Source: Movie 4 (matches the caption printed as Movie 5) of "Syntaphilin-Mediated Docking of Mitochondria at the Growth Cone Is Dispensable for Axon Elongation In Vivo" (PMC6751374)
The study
The authors film mitochondria in single retinal axons growing along the optic tract of living, anaesthetised zebrafish embryos, and test the role of the mitochondrial anchoring protein Syntaphilin.

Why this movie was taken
It is part of the basic description in wild-type embryos, at about 50-55 h after fertilization. Left panel: merge, with mitochondria in green (mitoEGFP) and the distal axon and growth cone in red (TagRFP on the plasma membrane and, through Lifeact, on actin filaments). Right panel: mitoEGFP alone, in white. Labelling is mosaic; neighbouring axons may also be labelled. Each frame is a maximal projection of a confocal stack, lateral view, anterior to the left, one stack per minute. Clock in hours:minutes. Scale bar 5 µm.

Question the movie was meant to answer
How do the growth cone's shape and position change over time, and where are the mitochondria and how do they move meanwhile?

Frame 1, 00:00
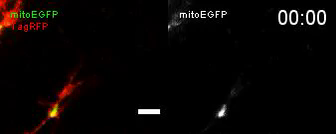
A retinal ganglion cell axon is growing along the optic tract, led by a growth cone that is pointing dorsally and posteriorly, the direction in which the tectum lies. In growth cones generally, actin polymerization pushes out filopodia and lamellipodia at the periphery, adhesion and myosin-driven traction turn that protrusion into advance, and microtubules entering behind consolidate new shaft. Mitochondria arrive along those microtubules on kinesin and dynein motors. Where they stop, they supply ATP and buffer calcium, and anchors such as Syntaphilin can hold them on microtubules. This wild-type recording asks whether mitochondria keep pace with the growth cone as it changes shape and moves.

At the start the growth cone is slender and elongated, as is common in axons travelling along a tract. The membrane and actin label fills a distal swelling that splits into at least two thin leading processes, with short side protrusions further back. Most of the mitoEGFP sits in one compact mass about 3 µm long, at the base of the growth cone and roughly 6 µm behind the distal swelling, across a narrower neck. It is probably several packed mitochondria, which this resolution cannot separate. Only faint mitoEGFP reaches the swelling, so the actin-rich front holds few mitochondria, or dim ones. One frame cannot tell whether the mass is anchored or moving.

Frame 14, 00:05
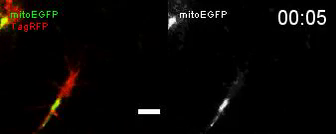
The growth cone is reorganising its front first, and the mitochondria at its base follow. Its forked tip resolves into a single broader lobe, and the membrane/actin-rich front moves roughly 3 µm along the tract. Meanwhile a long filopodium extends dorsally, swings anteriorly and shortens, as expected if actin-based exploration is followed by consolidation of one path.

The main mitochondrial mass stays nearly still for about four minutes while the front advances. In the last minute it lengthens and shifts 1-2 µm forward into the former neck, leaving the short side protrusions behind it. Because those protrusions stay put, the mass is probably being transported within the axon rather than carried along by it. Its earlier pause therefore was not permanent anchoring, though motor detachment or Syntaphilin docking could each explain it.

A thin mitoEGFP-labelled streak also enters the shaft from behind and moves closer, probably mitochondria arriving anterogradely. The front lobe still has only faint mitoEGFP.

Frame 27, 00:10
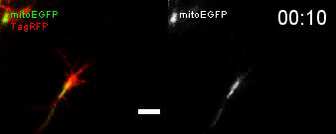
The mitochondria are now catching up with a growth cone that has paused to explore. The membrane/actin-rich body barely advances. It shortens and broadens, and sends out diverging filopodia dorsally, one leaning anteriorly and one posteriorly, plus a short side spike. This probably reflects actin-based sampling of the tract without net traction.

Meanwhile, the main mitochondrial mass moves about 5 µm forward, unevenly and farthest in the last minute, and stretches into the base of the lobe. A small subset runs ahead of it: a mitoEGFP spot lies inside the lobe about 5-6 µm in front of the mass at 00:06, and a short streak lies near the lobe's tip at 00:08. Both stand out from the faint signal that merely tracks the membrane label, so a few small mitochondria probably enter the actin-rich front before the mass does; by 00:10 they are no longer distinguishable. The long side filopodium on the shaft stays in place, which strengthens the case for movement within the axon. The mass's average, about 1 µm/min, is far below the 0.6-0.8 µm/s of fast runs in zebrafish sensory axons (PMC6579510), so brief runs between pauses or slow drift with the cytoskeleton are both possible; one stack per minute cannot separate them.

The trailing mitochondria advance less, opening a gap, so the mitochondria do not all move as one unit.

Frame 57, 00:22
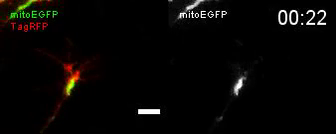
The growth cone remains paused and is now sampling two directions, while its mitochondria pack and hold at its base. The actin/membrane body makes almost no net progress for 12 minutes and keeps exchanging filopodia. By 00:20 a dense node of membrane/actin label forms on its anterodorsal side, and by 00:22 a filopodium roughly 8 µm long extends anteriorly from it, so the front is forked again. The node is probably local actin assembly at the base of a competing process; whether it will be stabilised is open.

The main mitochondrial mass shifts about 1 µm early, then stays in place from about 00:12, shortening into a rounded body before lengthening again. A trailing streak appears just behind it at 00:12 and is barely distinguishable by 00:14, so it has probably closed the gap and joined, at about 2 µm/min. Another faint cluster lies in the shaft by 00:22. Retention at the base fits local anchoring or loss of motor drive, but neither is tested here. The new node has only faint mitoEGFP, so its initiation did not require the main mass to enter it.

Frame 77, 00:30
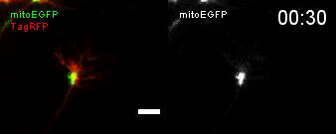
The growth cone is still paused, but it has dropped its fork and fans out into a broad exploratory front while its mitochondria gather more tightly at the base. The separate anterodorsal actin/membrane node does not become a stable branch: by 00:26-00:27 it is drawn into a wide fan, and by 00:30 a single dense dorsal node remains. A posterior lamella at 00:24 gives way to filopodia, one roughly 5 µm long at 00:28. Probably no contact has yet provided enough adhesion for traction.

The faint shaft cluster moves about 4 µm toward the mass between 00:22 and 00:23, then appears as its tail at 00:24, consistent with motor-driven anterograde arrival. The tail then shortens, the mass's rear moving about 2 µm forward and its front only about 1 µm, so the mitochondria pack behind a forward limit. Local docking or sparse peripheral microtubules could explain this.

The faint mitoEGFP-channel signal follows filopodia, so it may be bleed-through or diffuse EGFP rather than the dim mitochondria considered earlier.

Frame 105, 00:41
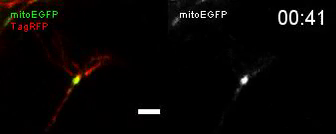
The growth cone is still paused, but it swaps its broad fan for a choice between two routes. Its dense dorsal membrane/actin node disperses by 00:35, and the side filopodia next to the mitochondria retract. Two arms remain, one anterodorsal and one posterodorsal. By 00:41 the anterior arm has thinned into faint filopodia roughly 10 µm long, while the posterior arm is shorter but denser. Actin and membrane are probably being redistributed toward the posterior side, though neither arm has yet become new shaft.

The main mitochondrial mass stays at the fork: it narrows and lengthens by 00:37, then rounds up to about 2 µm without entering either arm. This strengthens the idea of a forward limit there, by docking or by lack of microtubule tracks. A mitoEGFP streak occupies the shaft behind it at 00:37, fades by 00:39, and a fainter one is present at 00:41. Since the mass also gets smaller, some mitochondria may be leaving retrogradely as well as arriving; this sampling cannot settle the direction.

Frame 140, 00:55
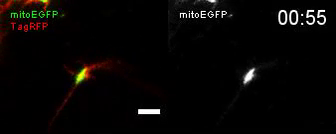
The growth cone is resolving its choice of route in favour of the posterior arm, and its mitochondria are accumulating toward that side. The anterior arm first regains dense membrane/actin at 00:43-00:45, then thins to one long process by 00:48 and is only a stub about 4 µm long by 00:55. The posterior arm lasts, splays at 00:50-00:52, and by 00:55 bears a faint filopodium reaching far posteriorly. Adhesion or guidance signals probably stabilise its actin while the anterior side disassembles, but the cone body has hardly advanced.

The main mitochondrial mass elongates from about 2 to 4 µm, its front moving 2-3 µm into the base of the posterior arm, so the earlier forward limit was not fixed. A faint cluster joins it from behind by 00:45. A mitoEGFP streak, several micrometres behind at 00:50, touches its rear at 00:52 and is gone by 00:55, leaving the mass larger. This favours net anterograde delivery and local retention. Mitochondrial entry follows the anterior arm's thinning, so it may reinforce the choice rather than start it.

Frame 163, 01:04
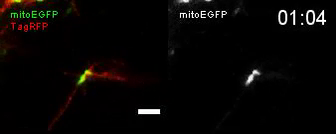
The growth cone is turning posteriorly, and its mitochondria bend toward the new route before that route has condensed. The anterior stub is lost by 00:58, and only a thin anterior filopodium regrows by 01:00. Meanwhile the posterior arm spreads into a faint fan, roughly 8 µm long by 01:00. By 01:02-01:04 its membrane/actin gathers into one straight posterior process, leaving a faint dorsal arc. Probably a favoured contact stabilises actin along this path, but the cone base has not advanced and the process is not yet shaft.

The front of the mitochondrial mass hooks posteriorly at 00:59 and remains bent as the process sharpens, reaching only its base. Microtubules bending into the fan could guide this, so mitochondria may support consolidation, though the fan came first. A trailing mitoEGFP tail at 00:58 shortens into the mass by 01:00, consistent with anterograde delivery. At 01:02 a piece about 1 µm long is nearly separate at the rear, then is continuous with the mass again by 01:04, which supports a cluster of several mitochondria.

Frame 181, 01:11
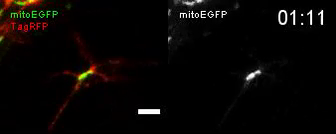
The growth cone abandons the posterior process it seemed to have chosen and returns to sampling several directions. The straight process shortens into a dense stump within a faint fan by 01:06-01:07, then thins to filopodia by 01:08. Its membrane/actin concentrates in a node just ahead of the mitochondria, and from there a new anterodorsal process appears by 01:10 and reaches roughly 8 µm by 01:11. Probably the posterior adhesions failed and actin assembly restarted at the node. The posterior turn described earlier was therefore provisional.

The mitochondrial mass loses its hook by 01:07 as the process collapses. It then forms a larger rear body with a thin forward extension, tipped by a small bead at 01:08-01:10, that reaches the node but enters no arm. Mitochondria bent toward the posterior route were thus not enough to stabilise it; the unbending may reflect microtubules withdrawing or being reoriented. The mass now lies at an angle to the shaft behind it, so the cone's base may itself be tilting posteriorly, perhaps under filopodial tension.

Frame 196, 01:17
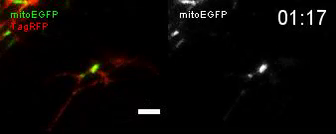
The growth cone drops its anterior option and rebuilds its posterior front, while most of its mitochondria move up to the site where the processes diverge. The anterodorsal process bends and thins by 01:14 and is essentially gone by 01:17. Membrane/actin meanwhile gathers in two posterior patches, one at the end of a short posteroventral arm and one about 5 µm ahead within a fainter dorsal arc. The posterior retreat noted at 01:11 was therefore temporary. Probably new adhesions are forming there, but neither patch is yet shaft.

The mitochondrial mass compacts from about 4 to just over 2 µm: its rear moves about 3.5 µm forward and its front nearly 2 µm, mostly after 01:14. It hooks briefly toward the posteroventral arm at 01:15, then points dorsally by 01:17 without entering either route. A bead about 1 µm long stays at its former rear, so its mitochondria probably differ in attachment or motor drive. From about 01:13 a thin process also spans from the shaft toward the posteroventral patch, although the projection cannot prove they join.

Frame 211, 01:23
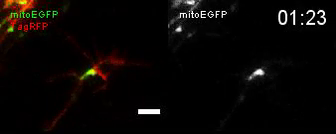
The growth cone keeps two posterior routes and strengthens both, while its mitochondria stay at their junction and turn from one toward the other. The membrane/actin patch in the dorsal arc becomes a denser posterior arm with short dorsal filopodia and a thin straight tip. From 01:21 the posteroventral arm condenses into a compact spur about 3 µm long, probably through actin bundling or local contraction. The process that appeared to link it to the shaft is lost, leaving a short recurved tip. Exploration has not ended: an anterodorsal filopodium appears by 01:22 and reaches nearly 10 µm.

The bead rejoins the mitochondrial mass by 01:19, making a rod about 4 µm long, so its separation was brief. The rod's front points dorsally, becomes two-cornered by 01:22, then bends toward the spur by 01:23, withdrawing from its dorsal position. Microtubules being redirected, or different mitochondria shifting along separate tracks, could explain this. Given the earlier failed hook, this bend does not predict commitment.

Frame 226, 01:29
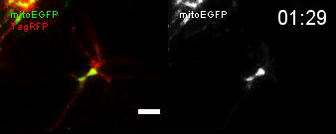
The growth cone gives up its posterior arm and shifts its front dorsally, while its mitochondria hold at the junction. By 01:25 the arm's dense membrane/actin has dispersed, leaving a thin filopodium that reaches about 15 µm posteriorly, then shortens and is barely detectable by 01:29. Label instead gathers in a node just dorsal to the mitochondria. A dorsal process brightens there by 01:27 and is roughly 10 µm long by 01:29. The posteroventral spur becomes tipped by a dense knob, then thins to a filopodium. Both routes that seemed to be strengthening at 01:23 were thus provisional, probably for lack of lasting adhesion or microtubule support.

The mitochondrial mass straightens by 01:25, losing its bend toward the spur, and both ends then stay nearly in place. It narrows in the middle into a larger front body and a smaller rear one, without clearly separating. This suggests two groups held at separate sites, by docking or balanced motors. The dorsal process forms without the mass entering it.

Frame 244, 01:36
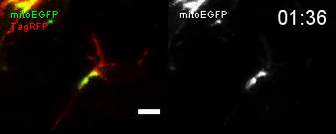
The growth cone keeps its dorsal process while competing filopodia turn over, and its mitochondria regroup at the base. An anterodorsal filopodium reaches about 10 µm at 01:30, then withdraws to a short hook by 01:35. In the dorsal process, membrane/actin forms a dense patch by 01:31-01:33, then spreads into a straighter process roughly 7 µm long by 01:36, probably as actin bundles reorganise. The posterior side, nearly empty since 01:29, is explored again: a faint arc spreads there from 01:32, and from 01:34 a small distal patch forms in it roughly 10 µm from the junction and brightens, so the direction is still unsettled.

The two mitochondrial groups behave differently. The front body holds, while by 01:33 the rear signal becomes a diffuse cluster about 3 µm further back in the shaft. By 01:35 one rod about 4-5 µm long spans the base, then narrows into two bodies by 01:36, the rear one now larger. A brief retrograde excursion or exchange with newly arriving mitochondria could explain this. Because the rear group relocates within minutes, the separate holding sites suggested at 01:29 were at most temporary. The anterior side spike is also lost, and the rear mitochondria realign with the shaft.

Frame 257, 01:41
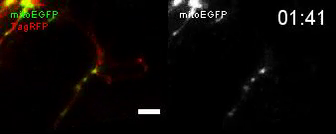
The growth cone keeps building its dorsal process while its compact mitochondrial group breaks up along the shaft. The short anterior hook is gone by 01:37. By 01:40-01:41 membrane/actin thickens the lower 4-5 µm of the dorsal process, whose thin tip curves anteriorly. The posterior routes persist: the posteroventral spur condenses, reaches out at 01:40 and shortens again, and the distal posterior patch compacts. Probably actin is bundling or contracting at several sites, so commitment is still unproven.

The two mitochondrial bodies separate by 01:37 and dim by 01:38-01:39, when a new cluster appears in the shaft about 9 µm behind the rear body. It could have left the base retrogradely or be a new arrival; it then moves about 2 µm forward by 01:41. The mitoEGFP at the base is now a string of small beads, and the total in the distal axon falls by more than half within five minutes. That is too abrupt for bleaching, and neighbouring axons stay bright. The axon's own TagRFP also drops by nearly half, so defocus exaggerates the loss, but the beading and the new spacing show real dispersal. The front bead holds at the junction, so retention there appears selective, and the dorsal process thickens despite a depleted base.

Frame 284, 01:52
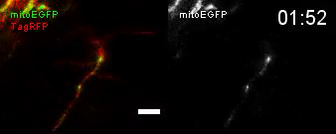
The growth cone is at last consolidating its dorsal process, and mitochondria advance into it beyond the old junction. The distal posterior patch and spur are lost by 01:48, leaving a thin filopodium there that shortens by 01:52. Dense membrane/actin shifts about 2 µm dorsally. The stretch behind it narrows until it resembles shaft, probably as microtubules extend and actin clears. Exploration continues: a faint anterior filopodium lengthens from 01:48, and by 01:52 a long one extends posteriorly from the new front.

The scattered mitoEGFP becomes a nearly continuous strand about 11 µm long at 01:44-01:46, then drops abruptly by 01:47. The total rises about 1.6-fold and falls by more than half within three minutes, more than the membrane label does. A passing train of mitochondria aligned end to end could explain this, but better focus for a few stacks probably contributes. The base is not lastingly refilled: by 01:52 the distal axon holds well under half the mitoEGFP it had at 01:36, although its membrane label is nearly four-fifths as bright. What remains is separate beads. The front bead ends about 3 µm further dorsally than at 01:41, just behind the actin-rich front, while another lies 8 µm back. Because actin built the process first, mitochondria probably support its consolidation rather than initiate it.

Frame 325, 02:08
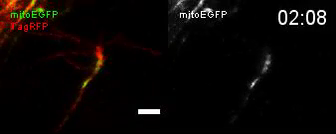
The growth cone keeps its dorsal route but stalls on it, while mitochondria collect just behind its actin-rich front. Membrane/actin first spreads into a broader anterodorsal lobe by 01:57, then compacts into a dense dorsal column by 02:08 without net advance. Side processes still turn over: a posteroventral filopodium reaches about 12 µm at 02:00 and is gone by 02:02. Several long anterior filopodia and a posterior one follow, some exceeding 10 µm. The stretch behind the cone stays narrow, which supports the consolidation noted at 01:52, but probably no filopodial contact yet gives enough traction.

The front mitochondrial cluster holds its position and enlarges by 02:02. A small bead that lies between the two groups from 01:54 behaves differently: it stretches at 01:58, and its brighter part moves rearward and merges with the rear group by 02:02, so retrograde movement feeds that group while the front one is retained. A fainter remnant stays nearer the front and fades. By 02:08 the front cluster extends rearward as a string 3-4 µm long. The rear group shifts about 1 µm forward by 02:02, partly through this merger, nearly 2 µm back by 02:05, then forward again. This suggests local retention at the cone base but competing motors or intermittent docking in the shaft; exchange between unresolved mitochondria is also possible.

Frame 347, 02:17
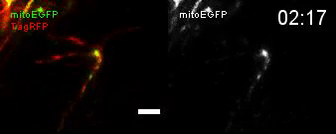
The growth cone remains stalled but shifts its exploration anteriorly, and its mitochondria move up to fill the site where its processes diverge. The dense dorsal membrane/actin column shortens, while two anterior filopodia persist. One gains a dense patch by 02:11 and the other, about 15 µm long, by 02:14. The second filopodium's patch lies about 3 µm further out by 02:17, through outward transport or fresh local assembly. The former posterior filopodium is lost by 02:12, and a new one nearly 10 µm long appears by 02:17. Neither direction has become shaft.

The rear mitochondrial group holds until 02:09, advances 1-2 µm by 02:11 and joins the front string by 02:12, so its back-and-forth ended in net anterograde movement. After a brief dimming, possibly from focus, mitoEGFP forms an anteriorly hooked arc by 02:15, then concentrates in a bright cluster at the cone's front by 02:17, leaving a bead about 5 µm behind. Microtubules entering the front could permit this advance, but the mitochondria do not visibly enter the filopodia, and earlier hooks did not predict commitment.

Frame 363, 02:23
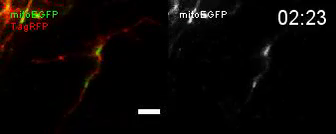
The growth cone swings its exploration back from anterior to posterior, and its front mitochondria reorient the same way. The posterior filopodium first shortens to about 5 µm at 02:18, then extends to roughly 14 µm by 02:20. Its base thickens with membrane/actin by 02:22-02:23. The dorsal-most anterior filopodium loses its dense patch and is gone by 02:23. The other anterior one persists, but its patch, after lengthening at 02:19-02:20, shrinks and drifts about 1 µm toward the cone, perhaps through retrograde actin flow or disassembly. The anterior shift noted at 02:17 was therefore temporary.

The front mitochondrial cluster loses its anterior hook by 02:20 and then tilts toward the posterior process, though it stays at its base. Actin-based extension again leads, and microtubules may realign behind it. The rear group holds until 02:22, then moves about 2 µm back along the shaft within a minute, so the gap widens while the mitoEGFP between them dims: retention and retrograde movement occur side by side. The shaft between them also bends, perhaps because tension across the cone has changed. Earlier reversals mean commitment remains unproven.

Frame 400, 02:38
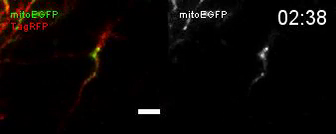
The growth cone gives up its posterior route and pushes a dense front dorsally beyond the place where it had stalled, while its mitochondria stay behind at the junction. The posterior process forks by 02:24-02:25 and shortens after 02:28. By 02:32-02:33 its membrane/actin is packed into a dense dorsal column about 5 µm long, which ends with short, posteriorly spread protrusions. The tip of this column lies about 3 µm beyond the cone's furthest earlier front, so this is a real advance, and the tip holds to 02:38 although the column loses density. The anterior filopodium persists: it branches, carries a transient dense patch at 02:30, and by 02:38 reaches faintly for about 20 µm, near neighbouring axons, though contact cannot be judged.

The front mitochondrial cluster rounds up at the junction by 02:28-02:30, losing its posterior tilt, and does not follow the column as it forms; by 02:38 two bodies are distinguishable, the smaller at the column's base. The rear group slips back another 1-2 µm by 02:25 and holds there until 02:30. It then moves about 4 µm forward by 02:33, probably by renewed anterograde transport, and stops at a bend in the shaft. Both labels dim from 02:31 and the mitoEGFP recovers by 02:38, so this is probably focus and not loss.

Across the recording, actin-based exploration repeatedly leads; mitochondria follow in steps and gather behind it, consistent with intermittent docking, though Syntaphilin's role is untested here.

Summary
A retinal growth cone explores with actin-rich protrusions, and some are consolidated into shaft, probably through adhesion, traction and microtubule entry. Mitochondria follow in pauses and short shifts. The cone's front advanced about 3 µm (00:00-00:05) while its main mitochondrial mass lagged at the base; a small mitoEGFP spot appeared in the front lobe at 00:06, and the mass moved up by 00:10-00:12. The cone then sampled anterior, dorsal and posterior routes, repeatedly dropping processes that had seemed favoured: a posterior one by 01:08 and another by 01:29. Mitochondria mostly stayed where the processes diverged, and small clusters joined them from the shaft.

From 01:29 a dorsal process lasted. The compact mitochondrial mass dispersed (01:37-01:41), showed briefly as a strand (01:44-01:46), and left separate beads, one of which entered the new stretch as it narrowed toward shaft (01:52). The distal axon never regained its earlier mitoEGFP. The cone then stalled again, trying anterior and posterior routes, before a dense dorsal front advanced about 3 µm past its furthest earlier position by 02:33, with the mitochondria still at the junction. Net advance was roughly 15 µm, but the proximal shaft itself shifted about 4 µm posteriorly, so tissue drift may contribute. Mitochondria probably support consolidation through ATP supply and calcium buffering, but neither was measured.

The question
The movie answers the descriptive question clearly for shape and main mitochondrial position, but only partly for movement. The growth cone changes from slender (00:00) to forked (00:41), to two posterior fronts (01:17), to a dorsal process with narrow shaft behind it (01:52), and to a dense dorsal column (02:38). In all five frames the brightest mitoEGFP lies at or just behind the cone's base, not in filopodia; the faint signal in filopodia tracks the membrane label and is probably bleed-through or diffuse EGFP. Mitochondria move forward in steps, with pauses, a dispersal and rearward shifts (02:00-02:05, 02:23-02:25). One stack per minute cannot follow individual mitochondria, resolve fast runs or separate docking from lack of motor drive. This is one wild-type axon and does not test Syntaphilin.

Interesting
1. The mitochondrial mass bent toward processes that later collapsed (00:59-01:07, 01:23-01:25). Its orientation may report provisional microtubule entry, without ensuring commitment. I am fairly sure of the bends, unsure of the cause. Imaging EB3 or doublecortin with mitochondria would test it; local microtubule disruption should abolish the bends.

2. The compact mass broke up shortly before mitochondria advanced into the dorsal process (01:37-01:52), and afterwards the distal axon kept only about half its earlier mitoEGFP while its membrane label recovered by 01:57. Release from docking, with some mitochondria leaving retrogradely, may allow advance. Confidence in the lasting drop is moderate; in the link to advance it is low, because it happened once. The bright strand at 01:45-01:46 is weak evidence, since it came and went within about three minutes and focus probably contributed. Faster volumetric imaging with photoconverted mitochondria would separate release, new arrival and fusion; comparing Syntaphilin loss and overexpression would test docking.

3. The shaft, straight at 00:41, is kinked at 01:52 and 02:38 and smoother in between (02:12), while long lateral filopodia come and go. Unequal traction may pull a weakly attached axon sideways. The bends are clear, the force is a guess, and embryo growth or drift is an alternative. Laser-cutting a filopodium and watching for recoil, with neighbouring axons as drift references, would test this.

